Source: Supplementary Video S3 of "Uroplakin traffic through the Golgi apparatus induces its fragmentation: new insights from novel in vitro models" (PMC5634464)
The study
The authors express tagged uroplakins, membrane proteins of bladder urothelial cells, in cultured cells and follow their route through the secretory pathway to the plasma membrane.

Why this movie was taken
It is one of three live recordings of MDCK cells (untreated, nocodazole, cytochalasin D). The cells express UPIb/UPIIIa-EGFP (green). Cargo release was synchronized: brefeldin A overnight, washout, 2 h at 20 °C to accumulate cargo in the Golgi, then 37 °C for filming. Here 20 µg/ml cytochalasin D was given for 30 min during the 20 °C step to disassemble actin filaments. Confocal time lapse, single panel, one image every 3.8 s according to the methods; some frames of the file are repeats. No clock or scale bar is visible. No red marker is described, so scattered red pixels and horizontal striping are probably file artefacts.

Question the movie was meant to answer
How do the EGFP-positive vesicles behave over time in a cell treated with cytochalasin D?

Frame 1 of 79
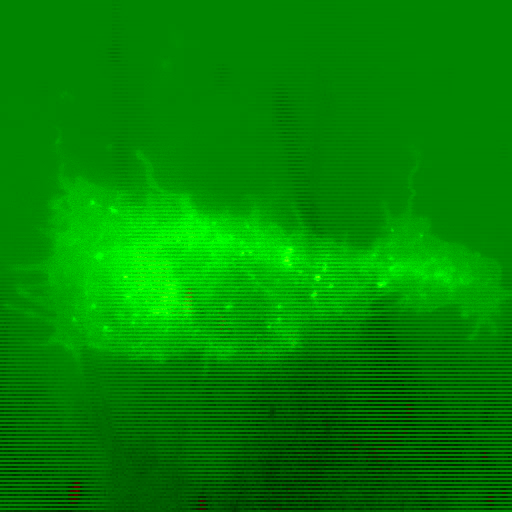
The cell is handling a synchronized wave of newly made uroplakin. UPIb and UPIIIa are tetraspanin and single-span partners; from other work, UPIIIa needs UPIb to leave the endoplasmic reticulum. Brefeldin A held the cargo back in the ER, washout let it move forward, and the 20 °C block collected it in the Golgi. Warming to 37 °C lets the trans-Golgi network bud carriers, which in many cells travel along microtubules by kinesin and dynein, while actin assists carrier fission, short-range myosin transport and cortical access before fusion. Cytochalasin D caps filament barbed ends, so this movie asks which vesicle movements survive without an intact actin network.

At the start, UPIIIa-EGFP is spread through an elongated cell, or possibly two touching cells, with its strongest signal in the broad, thick body. That signal probably includes Golgi and overlying membranes, although no compact Golgi ribbon is resolved; the dimmer neighbouring area may be the nucleus. A thin labelled line, about a tenth of the cell's length, slants across this dim area and could be a membrane tubule or a surface fold. Discrete puncta, likely post-Golgi carriers or endosomes, already lie centrally and near the edges. Thin labelled processes suggest some cargo is already at the plasma membrane; they could be retraction fibres or surviving filopodia. Movement cannot be judged yet, and striping may hide faint vesicles.

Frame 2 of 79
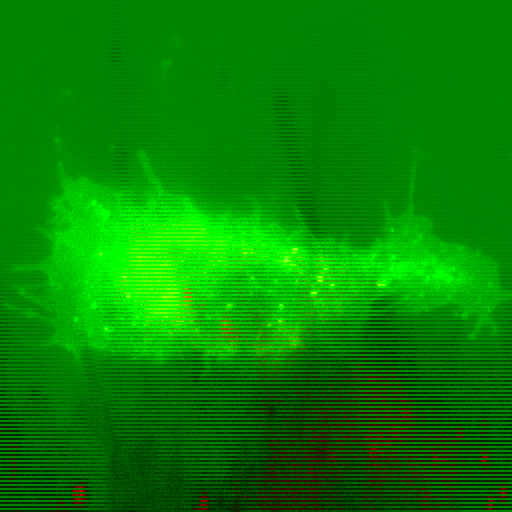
Most UPIIIa-EGFP carriers stay almost in place over this step, about 3.8 s if these are successive acquisitions. The scattered puncta, including the cluster where the cell narrows, keep nearly the same arrangement. Microtubule motors can carry vesicles several micrometres in that time, so most of these are probably tethered, pausing or resident endosomes. One punctum near the upper edge of the broad cell body may have shifted slightly inward, but identity is uncertain across a single step. The slanting line over the dim, possibly nuclear area is reduced to a short streak, as expected if a tubule retracted or broke, or left focus. One pair of frames cannot attribute any of this to actin loss.

The other clear change is in the labelled membrane processes: two that were curved or wavy are now straight, while their tips hold position. This suggests flexible tubes fixed mainly at their ends, favouring retraction fibres over growing filopodia; tension or passive flexing could straighten them. The cell body's brightening is too abrupt and patterned to read as cargo arrival and is probably a display or file effect.

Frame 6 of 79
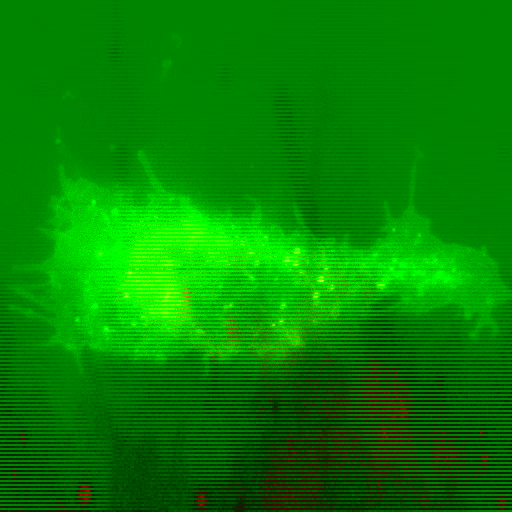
The cell still holds most of its UPIIIa-EGFP carriers in place, moving only a few locally. This interval contains repeated images, so it probably spans two acquisition steps, about 8 s. The group at the narrow part of the cell keeps its pattern, with shifts of about a punctum's width or less. In the central group beside the dim, possibly nuclear area, two neighbouring puncta draw slightly closer, which fits tethered jiggling or short motor steps but does not show fusion.

Puncta become more distinct in the smaller lobe, while a bright spot near the upper margin of the broad body is no longer evident where it was. These carriers may have moved laterally or crossed the focal plane; neither exocytosis nor a continuous long run is resolved. The persistent pauses could reflect microtubule docking or resident endosomes, and actin loss need not be the cause.

The long processes remain anchored, still favouring retraction fibres.

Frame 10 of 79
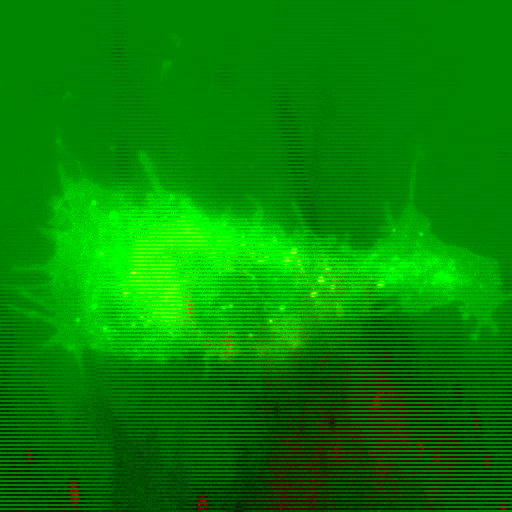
The cell can still move at least some UPIIIa-EGFP carriers, even though most stay put over these roughly 8 s (about two acquisition steps). Just below the dim, possibly nuclear area, a close pair of puncta first shifts together by about its own spacing. One then appears to leave its neighbour and turn up farther toward the lower cell margin, several vesicle widths away. If it is the same vesicle, the sequence of slow shift then longer jump fits an organelle switching from a pause to a motor-driven step, probably along a microtubule, a track cytochalasin D should leave intact. A vesicle entering the focal plane could look similar.

The carriers where the cell narrows and those near the upper edge of the smaller lobe only jiggle, so movement is uneven across the cell. In the smaller lobe, some signal looks more concentrated, but clustering cannot be separated from focus change. No fusion with the plasma membrane is resolved, and the long processes remain anchored.

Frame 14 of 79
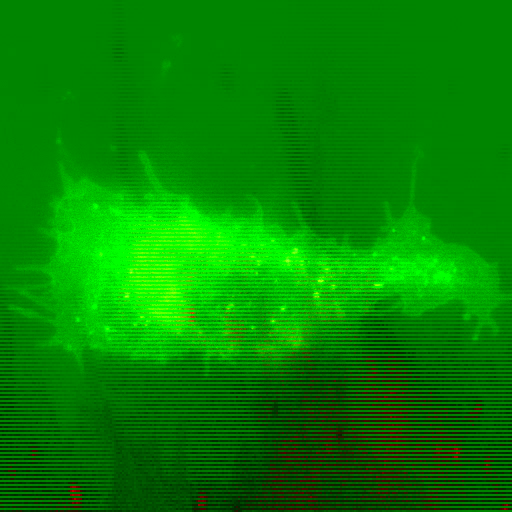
The cell keeps a few UPIIIa-EGFP carriers mobile with actin disrupted, and one appears to reverse direction over these roughly 8 s (two acquisition steps). The punctum below the dim, possibly nuclear area that had separated toward the lower margin first comes back almost against its stationary neighbour, then moves away again. If this is one vesicle, the back-and-forth path fits kinesin and dynein alternating on the same carrier along a microtubule. A vesicle tethered on a flexible link, or two vesicles trading places in focus, could look similar. The two do not fuse while close together.

A second close pair nearby reorients and becomes more compact, and a faint thin line now runs sideways from it for about three vesicle widths, ending in a small spot in both images. This could be a tubule pulled from a docked carrier, because it holds its place from one acquisition to the next. The puncta where the cell narrows keep their pattern apart from small shifts, some shared with the whole cell. Most carriers therefore still look tethered or paused. A larger bright patch near the upper edge of the broad body becomes an elongated, weaker streak, but neither exocytosis nor focus change can be singled out.

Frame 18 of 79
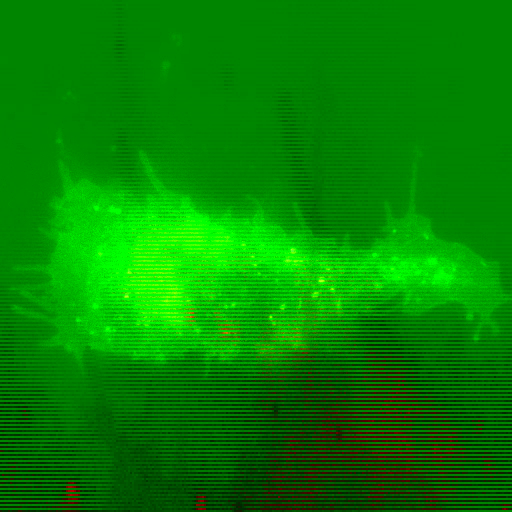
The cell still moves a minority of its UPIIIa-EGFP carriers over short distances while most stay docked, over about 8 s (two acquisition steps). Below the dim, possibly nuclear area, the punctum that had moved toward the lower margin first shifts back and dims. It is then missing from there, while a second spot appears against its old neighbour, which itself has shifted by about its own width. If this is the same vesicle, it has returned again, as expected from opposing microtubule motors or an elastic tether. The two remain distinguishable, so fusion is not shown.

The close pair nearby opens and turns sideways, and the thin line beside it persists, plainest in the latest image. A line seen in four consecutive acquisitions is hard to explain as one vesicle smeared by speed, which favours a tubule over motion blur.

At the entrance to the smaller lobe, an elongated carrier becomes rounder and dims by about a quarter without leaving its place, more like a focus change than exocytosis. A bright, elongated patch near the upper edge of the broad body is distinct again, making exocytosis a weaker explanation for the fading noted there. Puncta at the narrow part barely shift, and the long processes stay anchored.

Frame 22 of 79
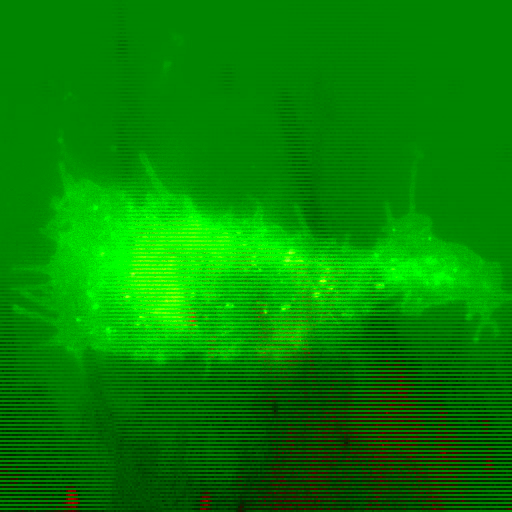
The cell again sends a UPIIIa-EGFP carrier away from its neighbour below the dim, possibly nuclear area while most others hold position, over about 8 s (two acquisition steps). The spot that had appeared against its neighbour is first replaced by one a few vesicle widths off toward the lower margin, then none is seen there. The neighbour itself moves a little more than its own width the other way. Opposite displacements suggest independent motors or tethers rather than shared cell drift. A third punctum nearby lengthens as the displaced one vanishes; it could have received that vesicle, but the path is not resolved.

The sideways pair closes up again, favouring tethered jostling over fusion, and the thin line beside it is gone, as if a tubule had retracted or broken. At the entrance to the smaller lobe, the dimmed carrier regains its brightness in the same place, so it was not exocytosed. The elongated upper-edge patch in the broad body gives way to two fainter spots on either side, which could be a carrier dividing or focal exchange.

Near the upper edge of the smaller lobe, a carrier that has crept for many seconds reaches the cell margin. Slow displacement of this kind could be transport or could follow the membrane as it reshapes.

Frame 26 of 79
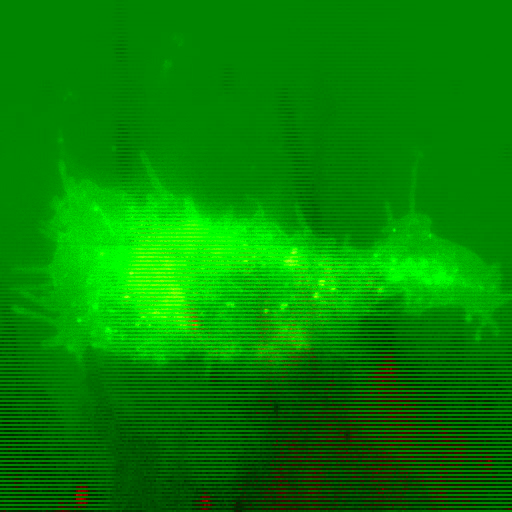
The cell may have drawn a UPIIIa-EGFP-positive membrane out into a tubule: in the broad end, a thin line now runs inward from a punctum that was compact before, over about 8 s (two acquisition steps). Motors pulling on an anchored endosome or post-Golgi carrier could make such a tube along a microtubule, without actin filaments. As it appears only in the latest image, a surface fold or a vesicle smeared by fast movement remains possible.

The punctum that had lengthened beneath the dim, possibly nuclear area becomes shorter and lobed, then tilts. This fits two apposed vesicles or a flexible carrier, and weakens the idea that it took up its neighbour by fusion. At the entrance to the smaller lobe, the carrier dims while shifting about its own width, probably partly leaving focus. Puncta at the narrow part keep their pattern.

Inside the smaller lobe, separate patches blend into a more continuous band; clustering or focal change could do this. No exocytosis is resolved.

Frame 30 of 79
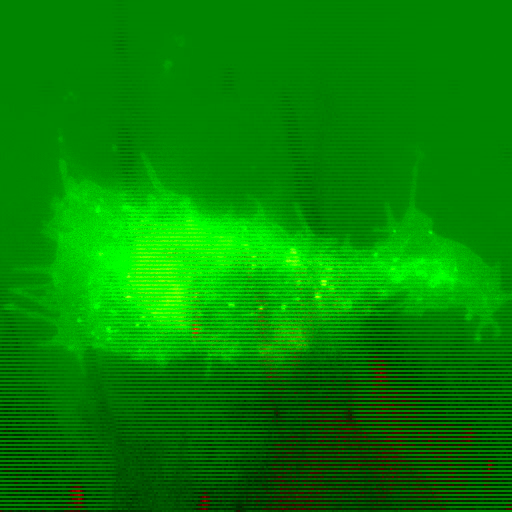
The cell does not maintain the possible UPIIIa-EGFP tubule in the broad end: over about 8 s (two acquisition steps) the thin line first shortens to a stub ending in a small spot, then only the compact punctum at its base remains. Passing through a stub fits a motor-drawn tube that retracted, rather than a fold or a single motion smear, but the tubule was too brief to count as sustained transport.

Below the dim, possibly nuclear area, the lobed carrier first elongates, then rounds up, and a nearby punctum steps away from it by a little more than its own width before easing partly back. The sideways pair overlaps into one short blob, but overlap or focus change could explain this without fusion. Puncta at the narrow part still mostly jiggle, consistent with tethering.

The smaller lobe's band separates into patches again, arguing against lasting clustering. Its membrane becomes more pointed beneath the long anchored process, suggesting tension there. Beside a docked punctum on its flank, the lobe begins to extend a new labelled finger, so its surface can still protrude under the drug. Incomplete actin loss, microtubule pushing or membrane pulled outward could do this. No exocytosis is resolved.

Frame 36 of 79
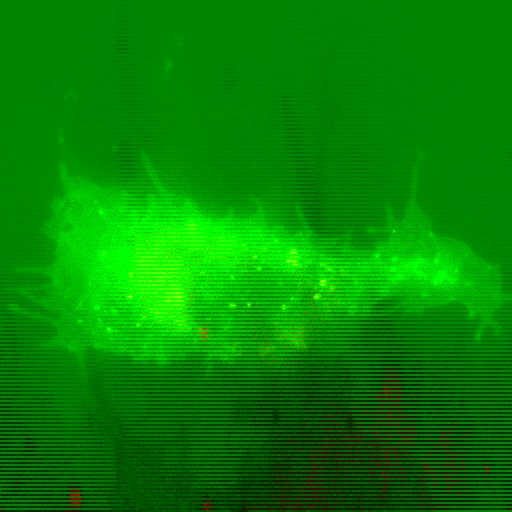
The cell moves one UPIIIa-EGFP carrier in a consistent direction while its neighbours stay docked, over about 11 s (three acquisition steps). Below the dim, possibly nuclear area, a punctum creeps toward the broad body in two small shifts, then jumps farther the same way, roughly halving the gap to a nearly stationary pair. Slow movement followed by a quicker run fits a carrier switching from a tethered state to motor transport on a microtubule. The motor is unknown, because the track's polarity is not visible. They stay separate, so no fusion is shown.

The bright pair where the cell narrows keeps its spacing to within a small shift, so actin loss has not released these carriers into free diffusion; microtubules or other tethers probably still hold them. A faint spot appears over the dim area, more likely from focal entry than budding. In the broad end, a short curved line appears near a docked punctum and could be another tubule or a fold.

The smaller lobe's membrane is drawn farther into a point beneath its anchored process, strengthening the case for tension there. Its new finger lengthens by about one and a half vesicle widths while the punctum at its base stays put, so the tip is advancing and the cell is still protruding.

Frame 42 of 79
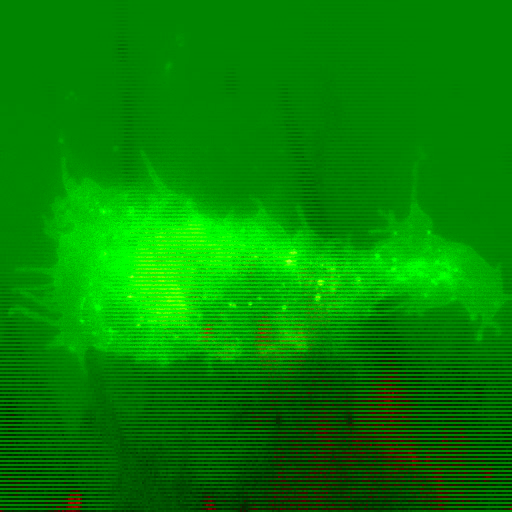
The cell brings a UPIIIa-EGFP carrier into view at the narrow part without disturbing the docked pair beside it, over about 11 s (three acquisition steps). This punctum is absent at first, appears abruptly several vesicle widths from the pair on the side facing the smaller lobe, then barely shifts. A fast motor-driven arrival followed by docking would look like this, but no path is seen, so focal entry is equally possible. The pair itself only tilts slightly, still consistent with tethering.

Below the dim, possibly nuclear area, the carrier that had jumped toward the broad body steps back by less than its own width and then returns; another faint spot then lies farther along. Two carriers crossing the focal plane explain this as well as one dividing. In the broad end, the curved line near a docked punctum is still visible, too long-lived for motion blur, so a bent tubule or a stable fold is more likely.

The smaller lobe's compact bright patch breaks into several puncta, again suggesting that its signal is a crowd of separate carriers. Its long process stays anchored over the pointed membrane, but its shorter upright process bends over, as a process losing internal support might. No exocytosis is resolved.

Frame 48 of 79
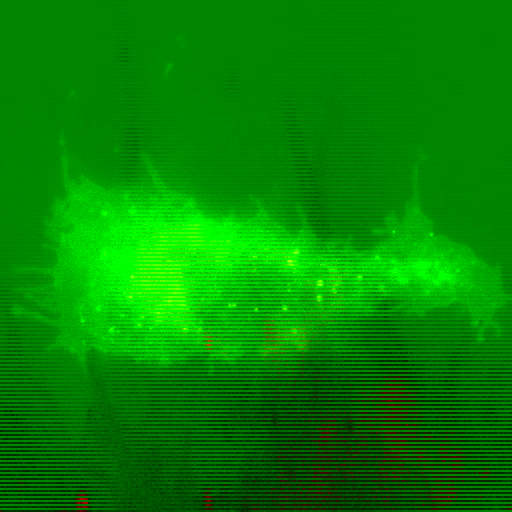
The cell holds a UPIIIa-EGFP carrier at the entrance to the smaller lobe while its brightness rises and falls, over about 11 s (three acquisition steps). The spot is dim at first, becomes about three times brighter in the same place, then loses half of that. A docked vesicle bobbing through the focal plane best fits this, since no spreading membrane signal suggests exocytosis.

The recent arrival at the narrow part holds its position, with only a small shift, as does the pair beside it, so it behaves like a docked carrier, however it got there. Below the dim, possibly nuclear area, the carrier that had jumped toward the broad body moves back by more than its own width, away from the pair it had approached. Such a partial reversal fits opposing microtubule motors or recoil on a flexible tether.

The curved line in the broad end now joins a docked punctum at its base, as a tubule would, before weakening.

The smaller lobe's puncta blend into patches again, probably through regrouping or focus change. Its long process kinks and straightens again with its tip fixed, so it is flexible and not under steady tension. The bent upright process shrinks to a stub, while the lateral finger stays extended.

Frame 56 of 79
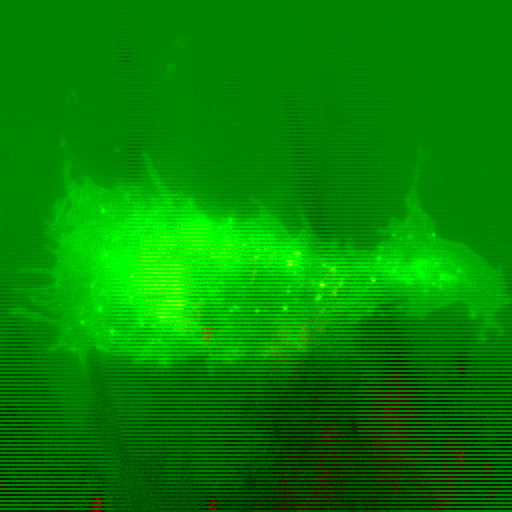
The cell carries a UPIIIa-EGFP carrier outward to its lower margin, over about 15 s (four acquisition steps). The bright punctum there moves the same way in each of three steps, about three vesicle widths in all, stretching toward the margin on the way, and is then gone in a single step. Directed movement ending close to the surface could lead to exocytosis, but no spreading signal is seen. At this sampling a brief flash could be missed, and leaving focus is equally possible. The path shows that stepwise transport can still reach the cell edge under the drug; microtubules are the likely track.

The cell also appears to release the carrier that had docked at its narrow part. It barely moves for most of the interval, is then missing while several puncta appear nearer the docked pair, and a similar punctum finally lies beyond the old position, closer to the smaller lobe. If this is the same vesicle, it stepped back before a fast run; exchange through focus remains possible. The pair stays close to its place while its lower member elongates and tilts, so tethering still fits.

The smaller lobe's long process keeps its tip while membrane bulges up its lowest part and the cone beneath narrows. The side finger shortens, and the upright stub is reduced to a bump.

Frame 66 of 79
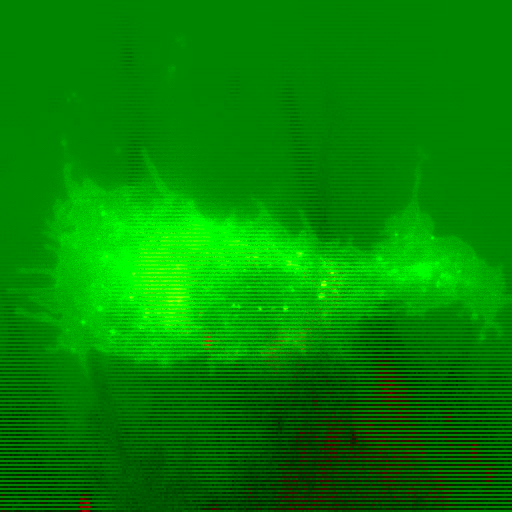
The cell draws the membrane bulge back down from the long anchored process on the smaller lobe, over about 19 s (five acquisition steps). The process keeps its tip while the swelling at its base flattens into a broad cone, leaving a longer, thinner strand. That strengthens the case for a retraction fibre rather than a growing filopodium. Returning membrane tension or residual contractility could cause the withdrawal, even with actin disrupted. On the lobe's flank, the side finger and the bump left by the upright process merge into one broad bulge.

The UPIIIa-EGFP carrier thought to have run toward the smaller lobe gives no sustained run: it jumps about three vesicle widths onward, then a similar distance back and sideways, and is no longer distinct before the end. A reversing carrier or focal exchange would look like this, and no spreading signal indicates exocytosis.

The docked pair at the narrow part barely moves. Below the dim, possibly nuclear area, the close pair swings around itself and overlaps before separating side by side, as two tethered carriers might, while the other puncta hardly shift. Most carriers therefore remain tethered or paused while the cell's surface reshapes, so shape change alone does not set them moving.

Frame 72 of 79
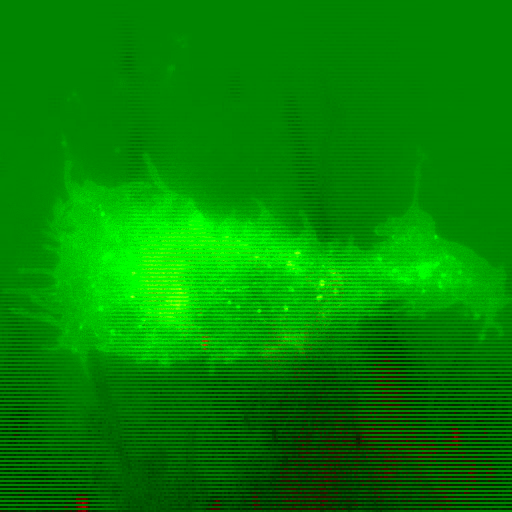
The cell opens a close pair of UPIIIa-EGFP carriers below the dim, possibly nuclear area, over about 11 s (three acquisition steps). One punctum shifts toward the dim area and they separate by about two vesicle widths early on, then roughly hold that spacing while the neighbouring carriers barely move. A short motor step followed by renewed tethering fits, and separation shows the two had not fused.

A thin labelled line appears beside the thick body in one image; in the next it is gone from there, and a line about five vesicle widths long lies across the dim area, starting next to where the first one ended. One tubule swinging over would explain both, as would two separate tubules; a fast smeared carrier is possible for either image alone. Like the earlier line in the broad end, it could be membrane pulled along a microtubule, which does not require actin filaments. Faint puncta also come and go under the docked pair, which itself stays put, so a passing vesicle or focal exchange is likely.

The smaller lobe pushes a rounded bulge sideways beneath its anchored process. Cortex weakened by cytochalasin D could allow such bulging, though the cause is not shown. No exocytosis is resolved.

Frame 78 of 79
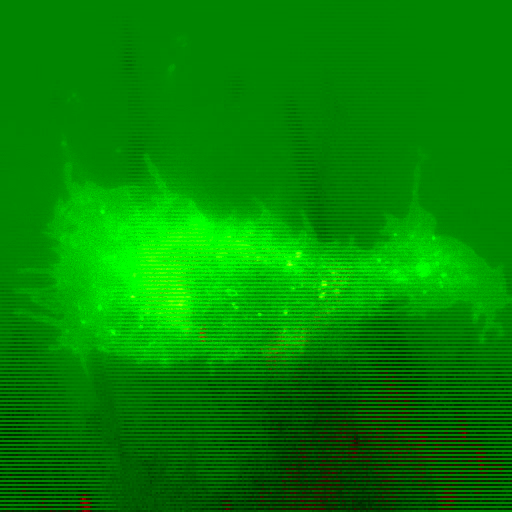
The cell keeps a UPIIIa-EGFP tubule for several seconds and then appears to fold it up, over about 11 s (three acquisition steps). The line across the dim, possibly nuclear area remains in the next image, bends at one end, and finally becomes a small ring. A flexible membrane tube that lost the pull on one end and recoiled would do this. Its persistence across acquisitions rules out a single smeared vesicle, although a tube entering and leaving focus could mimic some of the shortening.

Just beneath it, the recently opened pair closes again until the two carriers nearly touch, consistent with a flexible tether and still not proof of fusion. The neighbours and the docked pair at the narrow part shift by no more than about their own width.

The smaller lobe's rounded side bulge becomes smaller and forked, so it was a transient protrusion, while the punctum at its base, which had dimmed, is distinct again in its old place. The lobe's bright cluster looks more compact, through regrouping or focus change.

Across the movie, intermittent movement and brief tubules persist after cytochalasin D, as expected if microtubules still supply tracks. This recording alone cannot show that dependence or any slowing, and exocytosis was never resolved.

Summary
Brefeldin A washout and the 20 °C block gather newly made UPIb/UPIIIa in the Golgi. At 37 °C, membrane carriers leave for the surface. In other cells microtubule motors usually carry them far, while actin aids fission, short transport and cortical access. Counting repeats, the movie covers about 2.5 min. Most EGFP-positive carriers stay docked; several in the broad body and a pair at the narrow part hold their places throughout. A minority move briefly: one carrier below the possible nucleus seems to reverse (by about 25 s, frame 14), another creeps and jumps (about 70 s, frame 36) then partly returns (frames 42–48), one apparently arrives, pauses and leaves the narrow part (roughly 75–105 s, frames 40–56), and one steps outward to the lower margin and vanishes (about 90–105 s, frames 48–56). Probable tubules form and disappear, some within a step (frame 26), others lasting several (frames 12–18 and 72–78). On the smaller lobe a finger extends and shortens, and membrane bulges up an anchored process and withdraws (frames 28–78). Broad central signal persists, and no exocytosis is resolved.

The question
After cytochalasin D, most EGFP-positive vesicles remain in place or jiggle, while a few make short, intermittent and sometimes reversing movements, and some draw out into brief tubules. Frames 6–22 show reversal below the possible nucleus, frames 30–36 and 48–54 give the clearest directed displacements, and frames 40–56 suggest arrival, pausing and departure. Frames 1, 30 and 78 show the docked pair persisting. The movie answers partly: the mixture of behaviours is clear, but individual paths are not, because sampling is coarse, vesicles cross focus, and striping hides faint ones. It cannot show that actin loss slows or spares traffic, or that microtubules drive it. The companion recordings show other cells with different framing and display, so a fair comparison needs matched cells and proof of actin disassembly.

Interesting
1. Carriers appear to grow tubules with actin disrupted. One spans the possible nuclear area for at least two acquisitions, then bends into a ring (frames 72–78); another joins a close pair (frames 12–18). In HeLa cells, blocking myosin II or KIF20A leaves long Golgi-connected tubules that fail to divide (PMC5665954), so impaired fission is one explanation; confidence is moderate for the shape, low for the cause. Counting tubules in matched untreated and nocodazole-treated cells would test it.

2. The smaller lobe extends a finger, loses an upright process and bulges, while its long process keeps its tip (frames 28–78). Anchored fibres may hold a weakened cortex under uneven tension, or some actin may survive. The shape change is certain, the cause not. LifeAct imaging with blebbistatin or drug washout could separate these.

3. The smaller lobe's scattered patches give way to a compact bright cluster (frames 56–78). This could be grouping of endosomes or carriers, perhaps at a recycling site. Confidence is low because focus could explain it. Fast z-stacks with Rab11 and trans-Golgi markers would distinguish these options.

